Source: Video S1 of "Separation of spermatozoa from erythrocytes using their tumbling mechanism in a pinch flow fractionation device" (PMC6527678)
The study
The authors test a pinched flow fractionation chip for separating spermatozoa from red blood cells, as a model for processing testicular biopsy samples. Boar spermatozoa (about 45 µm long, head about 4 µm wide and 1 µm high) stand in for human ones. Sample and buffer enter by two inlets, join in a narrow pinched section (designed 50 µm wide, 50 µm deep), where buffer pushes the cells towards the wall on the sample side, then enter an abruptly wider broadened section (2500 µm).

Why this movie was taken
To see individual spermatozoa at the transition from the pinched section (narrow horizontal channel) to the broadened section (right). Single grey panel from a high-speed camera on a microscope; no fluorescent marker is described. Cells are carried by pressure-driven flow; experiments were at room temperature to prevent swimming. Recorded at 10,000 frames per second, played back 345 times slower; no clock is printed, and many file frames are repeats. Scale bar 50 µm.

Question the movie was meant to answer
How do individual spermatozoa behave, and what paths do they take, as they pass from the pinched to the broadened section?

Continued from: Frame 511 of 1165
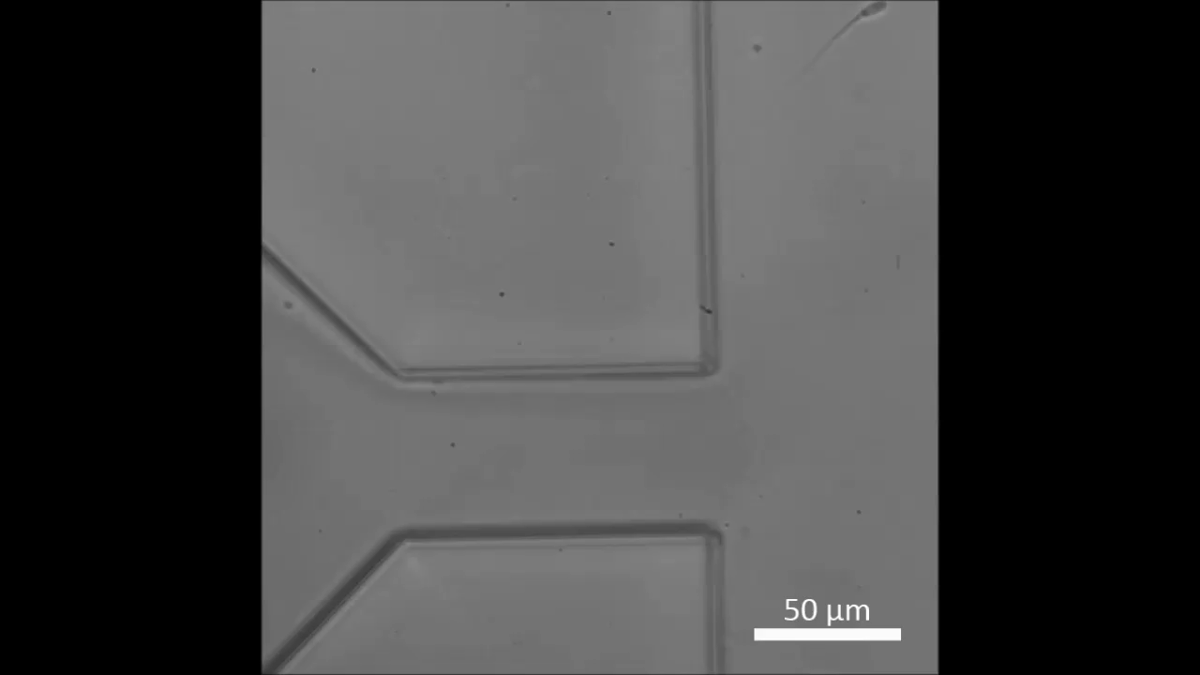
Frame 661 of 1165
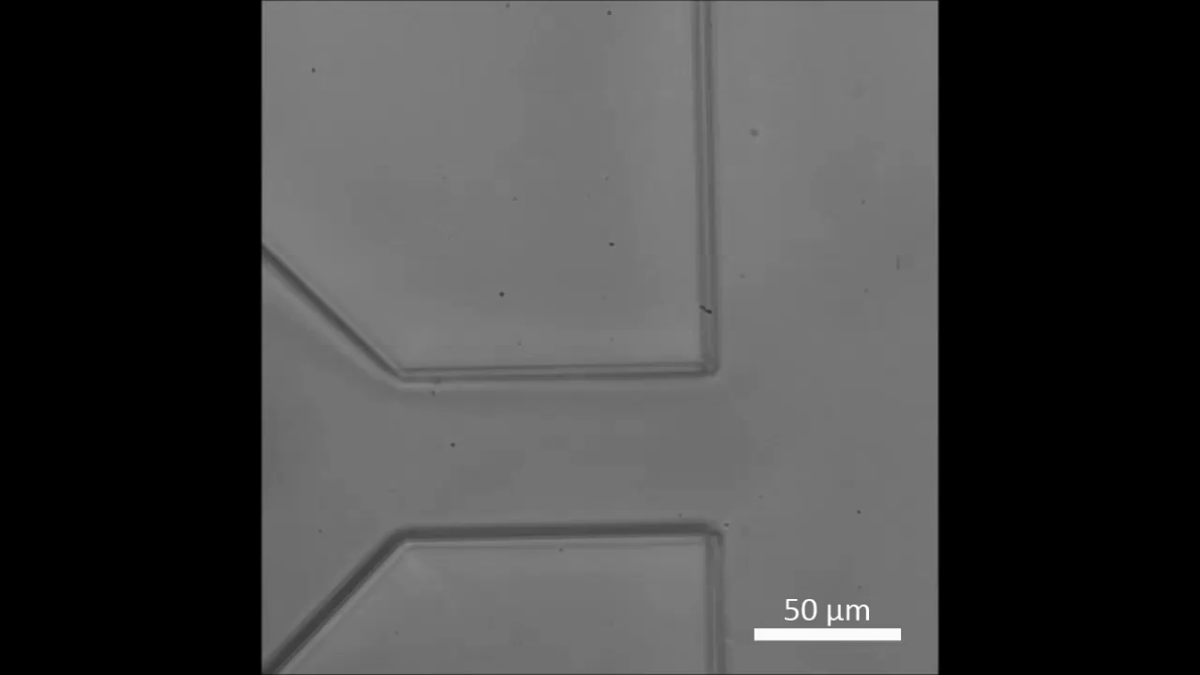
The second sperm is carried out of view at once, and no further spermatozoon follows it, which again suggests a dilute sample. The second small tailless body now traces the wall-side stream. It closes to within a few micrometres of the sample-side wall in the pinch, turns tightly around the corner and is about 13 µm from the side wall by the end. It speeds up in the funnel, holds a steady pace of nearly 3 µm per frame through the pinch, then slows to below 1 µm per frame as the flow spreads.

The first such body followed the same lane to within about a micrometre at matching points, so the flow looks steady. The differing sperm lanes, about 28 and 52 µm, therefore more likely come from the cells: the first passed head first along the wall, while the second tumbled and moved off it. Depth in the channel could also contribute, and two of each is a small sample.

At about 2–3 µm across, the tailless body is too small for an intact red cell; a shed cytoplasmic droplet or cell fragment is a guess. That it lies closer to the wall than either sperm fits the sperm having a larger effective size.

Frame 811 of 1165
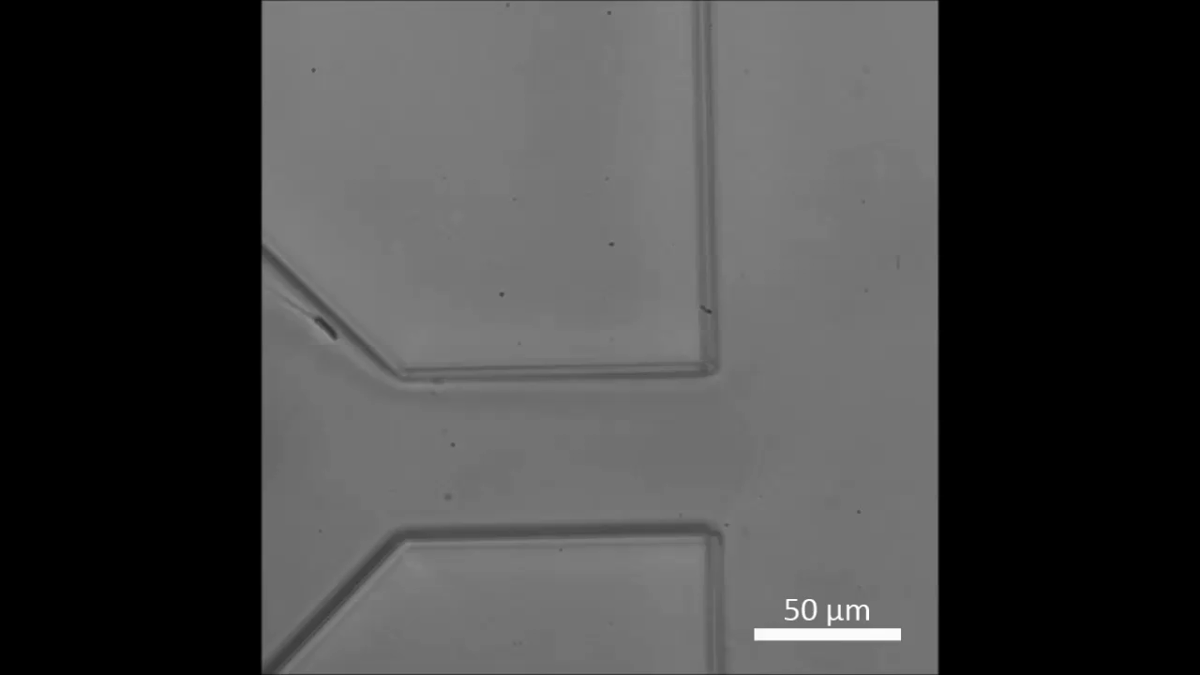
A third spermatozoon enters along the sample-side funnel wall after a further gap, head first and already aligned with the flow. Its narrow, dark head is about 10 µm long, roughly parallel to the wall and 5–6 µm from it, and moves at about 1 µm per frame. The flagellum trails nearly straight to the edge of view and sits slightly farther from the wall upstream than the head does. That is how a passive filament should lie on converging streamlines, drawn taut as the flow accelerates. No beat is evident.

The three clear spermatozoa have not all arrived the same way: the first and third came head first and the second tail first, so the funnel aligns cells with the flow without choosing which end leads. The narrow head again suggests an edge-on flat face.

The tailless body left at a steady pace, still roughly 15 µm from the side wall, supporting steady flow. A compact, tailless body about 2 µm across is now racing into the pinch on the buffer side, covering about 46 µm while the sperm head moves about 8 µm.

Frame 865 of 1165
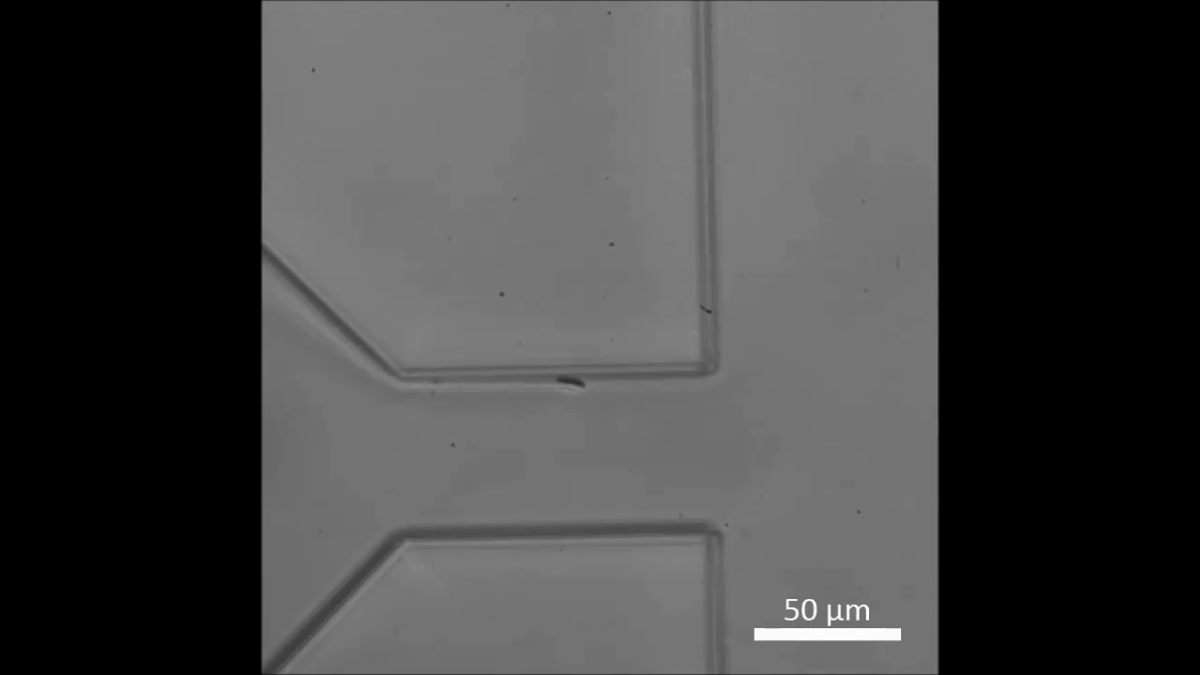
The third spermatozoon is drawn into the pinched section head first, and the converging flow presses it closer to the sample-side wall. Its head-to-wall gap shrinks from 5–6 µm to about 1–2 µm, too close to tell whether they touch. The head speeds up from about 1 µm per frame in the funnel to nearly 3 µm per frame in the pinch.

The flagellum trails nearly straight without a visible beat, then lies along the wall's edge behind the head. The head turns from about 45° to within roughly 15° of the pinch axis, its leading end still tilted away from the wall. It briefly pales and darkens again, perhaps rolling or tilting.

The buffer-side body covers about 73 µm while the sperm moves 10 µm, then curves toward the opposite side of the broadened section. Its roughly 10 µm distance from the buffer-side wall, where the flow is much faster than beside the sperm, explains both its speed and mirrored path. It is compact and tailless, so it is not a sperm, but it shows that something in the stream escapes pinching.

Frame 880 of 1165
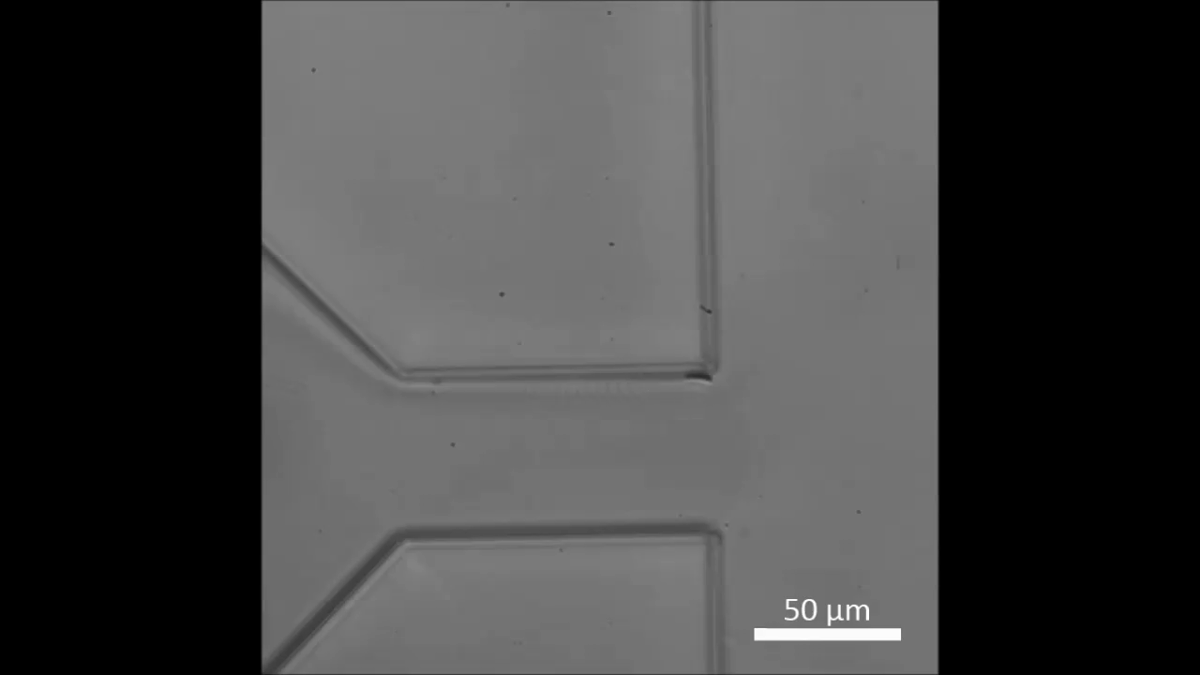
The third spermatozoon slides along the sample-side wall to the end of the pinch, still head first, and its head is pressed even closer to that wall. The head advances about 43 µm at a nearly constant 2.7 µm per frame, as expected where the channel no longer narrows, and it gives no sign that the cell is sticking.

The head now merges with the wall's dark edge, its centre perhaps only 1–2 µm away, though that edge makes the gap uncertain. A 4 µm wide head could fit there only with its flat face toward the wall, which its narrow profile supports. Its outward tilt eases from about 15° toward parallel, and it pales then darkens, perhaps wobbling or rolling slightly.

The flagellum is faint but lies straight along the wall behind the head, with no hook, unlike the second sperm's leading tail. Trailing in slower fluid should keep it drawn out, so this cell shows no sign of tumbling inside the pinch. If pinch position sets the lane, it should exit closer to the side wall than the second sperm.

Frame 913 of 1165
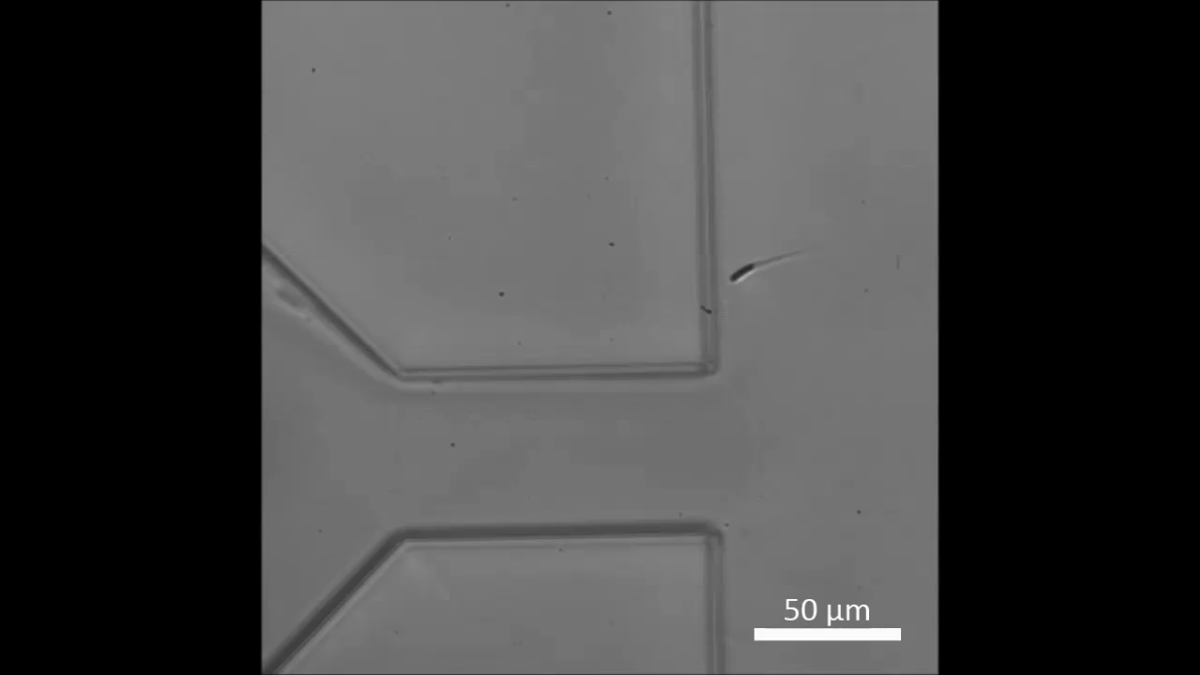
The third spermatozoon rounds the corner head first and then tumbles beside the side wall, turning tail first as faster outer flow carries its flagellum past its head. The head turns about 100° in the ten frames or so around the corner and roughly another 110° in the next twenty, far faster than the first sperm turned. The tail, at first behind the head, swings outward through perpendicular and ends about 15–20° downstream. The first sperm stalled nearly broadside, but this one passes that orientation, probably because shear is stronger closer to the wall.

The head drifts from about 2–3 to 8–9 µm from the wall, perhaps because rotation levers it outward or streamlines spread. It is still closer than the first two cells were at this stage, in keeping with its position hard against the pinch wall. The pale, broad head narrows and darkens, probably by rolling edge-on, while the tail stays gently curved.

A pale body about 10 µm long moves down the sample-side funnel wall, possibly a fourth sperm showing its broad face; its tail and leading end are uncertain.

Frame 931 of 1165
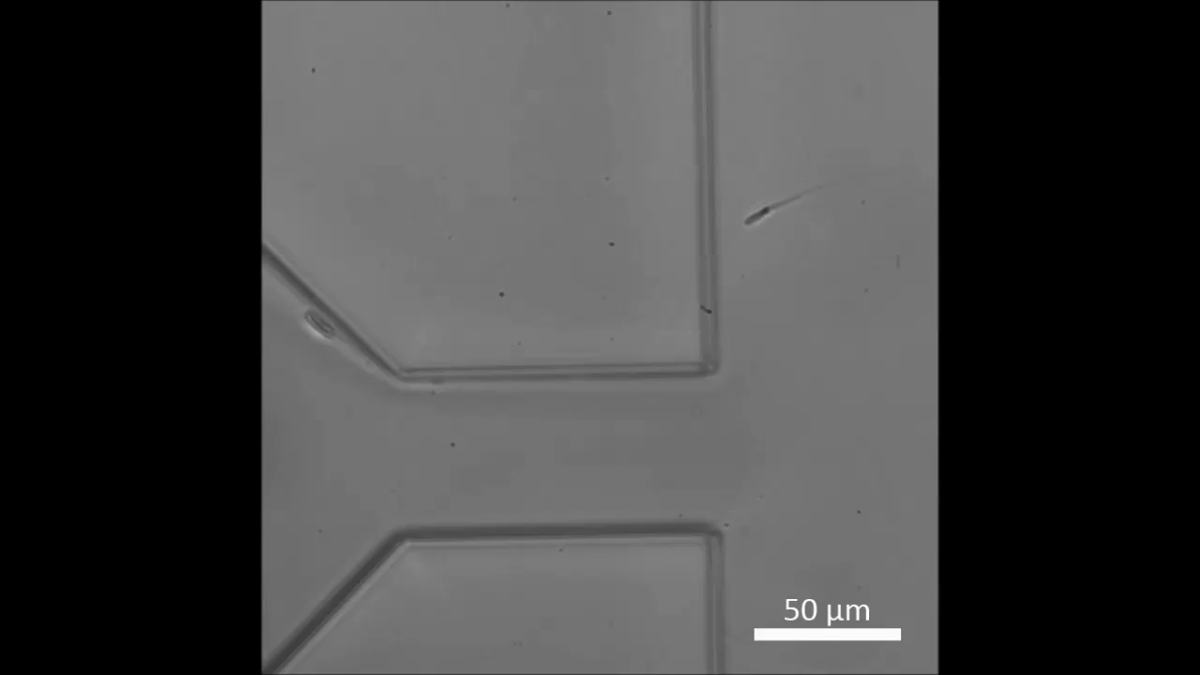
The third spermatozoon's tumble nearly stops while it is carried tail first along the side wall. Its head keeps pointing wallward, about 30° from perpendicular to the wall, and its flagellum comes into line with it, shifting from about 15° to 22° downstream of perpendicular. This is the outward and downstream orientation in which wall shear stretches a filament, probably why the tail's slight bend relaxes. The second sperm settled along a similar axis with its ends reversed. Weaker shear farther out may also slow the turning, as the head drifts from about 8–9 to 14–15 µm from the wall while advancing about 19 µm. No tail beat is evident.

The possible fourth sperm advances about 13 µm along the sample-side funnel wall, holding a roughly 6 µm gap. It resolves as an oval with a bright rim, about 10 by 5 µm, which fits a head seen broad face on. No tail trails behind it. A faint line ahead stays joined to its downstream end as it moves, so it is more likely a leading tail than the wall's halo, and this cell is probably travelling tail first.

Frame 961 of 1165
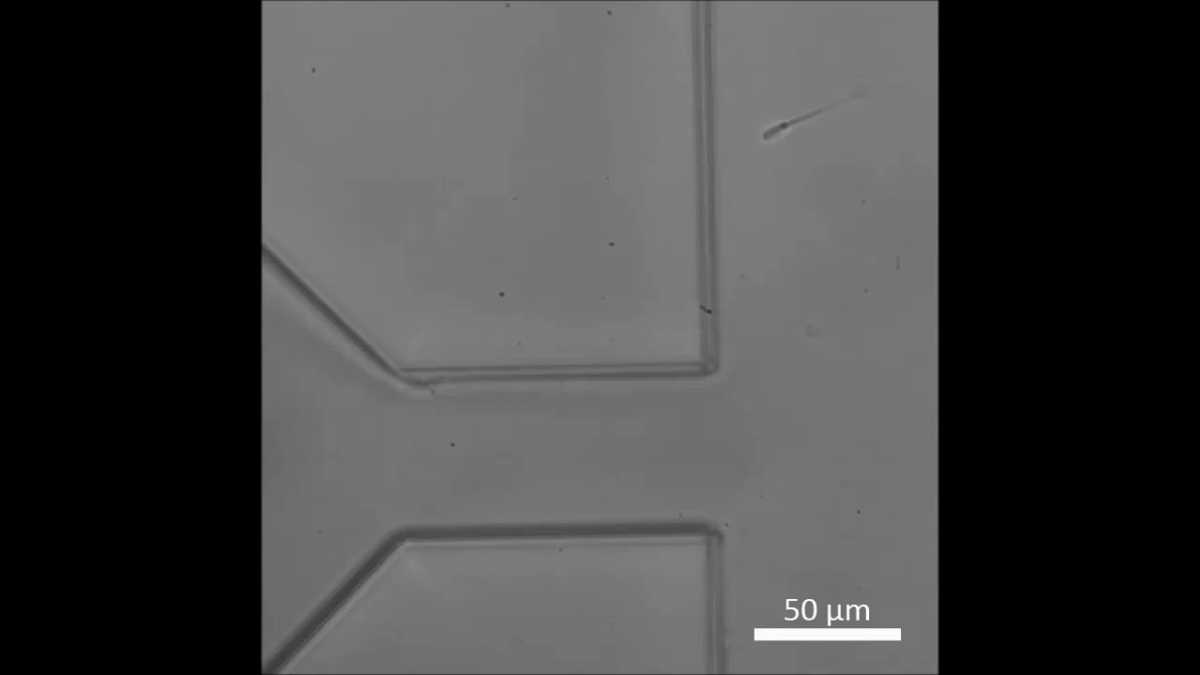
The fourth cell is drawn into the mouth of the pinch and turns with the converging flow, as the earlier ones did. Its long axis swings from about 45° toward the pinch axis before the corner, and its pace roughly doubles. The head closes from a 6 µm gap until it merges with the dark edge of the sample-side wall. The pale oval becomes a thin dark rod on the way, probably by rolling edge-on, the same wall-facing posture inferred for the third sperm. Nothing trails behind the head and a faint strand again shows ahead of it along the wall, so it is probably a sperm entering tail first, like the second one.

The third sperm advances about 29 µm tail first with almost no further turning and a nearly straight flagellum. Simple shear should keep rotating a cell so far from the flow direction, so spreading flow probably holds it there. Its head drifts from about 15 to 22 µm from the side wall, consistent with fanning streamlines.

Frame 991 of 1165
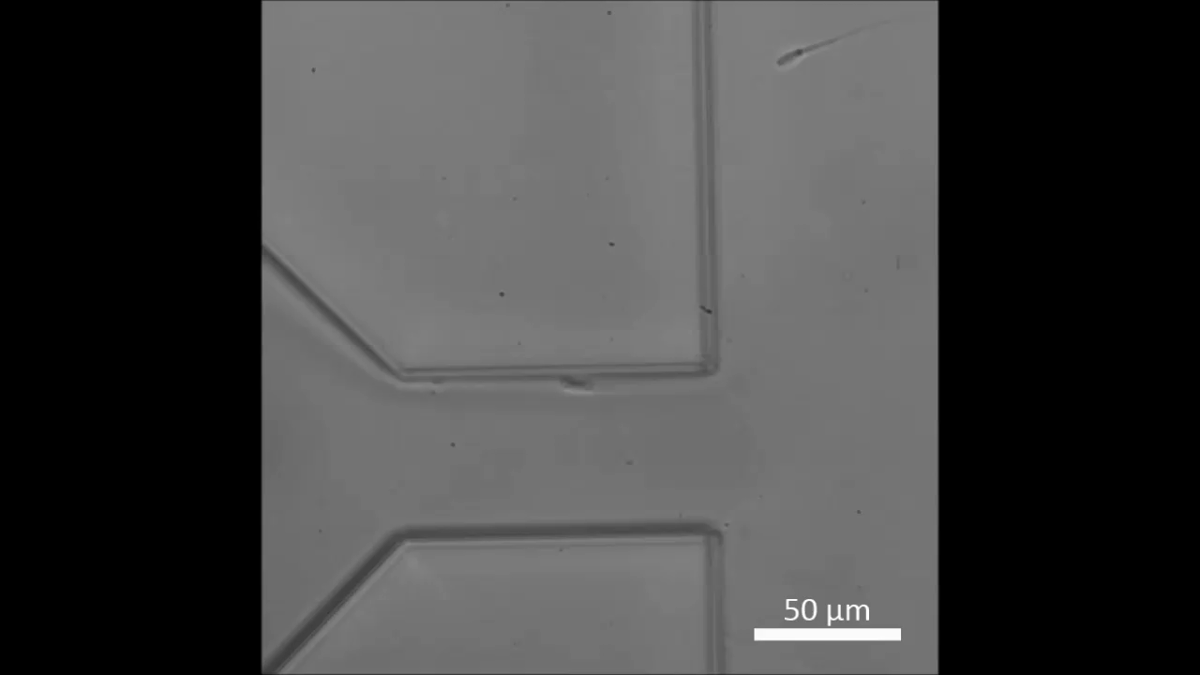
The fourth cell is a spermatozoon sliding tail first along the sample-side wall of the pinch: its flagellum now shows as a thin strand ahead of the head, lying straight along the wall. It keeps a roughly steady pace of nearly 2 µm per frame, as expected once the channel stops narrowing. Its head stays dark and narrow, centred about 2 µm from the wall, with its neck end tilted outward by about 10°. It averages only about two-thirds of the third sperm's pace; perhaps it is closer to the channel floor or ceiling, or brushing the wall. The second sperm, also tail first, rode 4–5 µm from the wall and buckled here. This one has not, probably because its head still lies in slow fluid with its tail.

A small tailless body near mid-channel shows how steep this shear is: it covers nearly 60 µm while the wall-side head covers about 12.

The third sperm moves on about 25 µm tail first with little rotation, its head drifting from 22 to 27 µm from the side wall. Its flagellum bows gently, the outer end lagging slightly, without a visible beat.

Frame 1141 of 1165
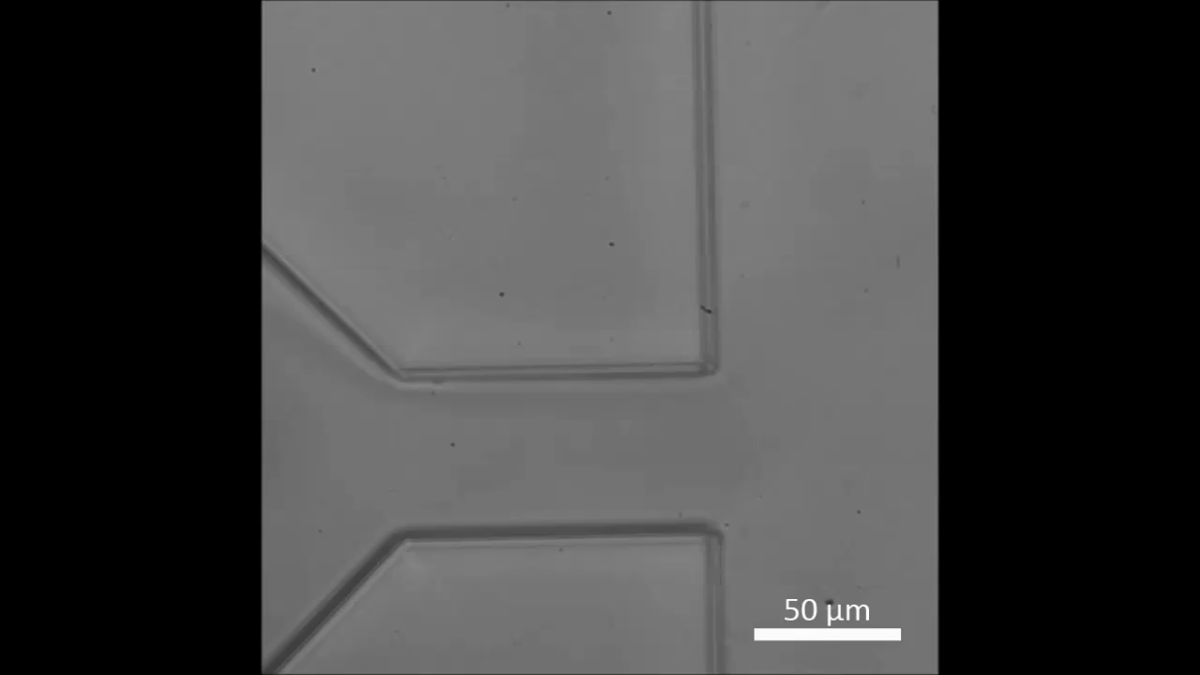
The fourth spermatozoon leaves the pinch tail first and tumbles as it rounds the corner. Near the exit its head lifts from about 2 to 4 µm off the wall and speeds up from 2 to over 4 µm per frame, while the leading tail stays in slower fluid beside the corner. The head then swings outward around the tail: the cell turns about 210° in some forty frames and ends with its head leading. The tail stays fairly straight, without the second sperm's hook, perhaps because this cell turns in the open rather than against the pinch wall.

The head moves out to about 21 µm from the side wall within ten frames of leaving, against 7 µm for the third sperm at a similar stage, although both had hugged the pinch wall. So pinch position alone does not set the lane; tumbling tail first over the corner probably carried this cell onto outer streamlines. Midway the head looks round, about 5 µm across, so it is probably tilted in depth.

It settles near 40–45° to the wall, head outward, the posture the second sperm took, and slows to about 0.8 µm per frame as it drifts out to 43 µm before leaving. The third sperm leaves about 28 µm out, tail first, and a small tailless body again follows the buffer-side path.

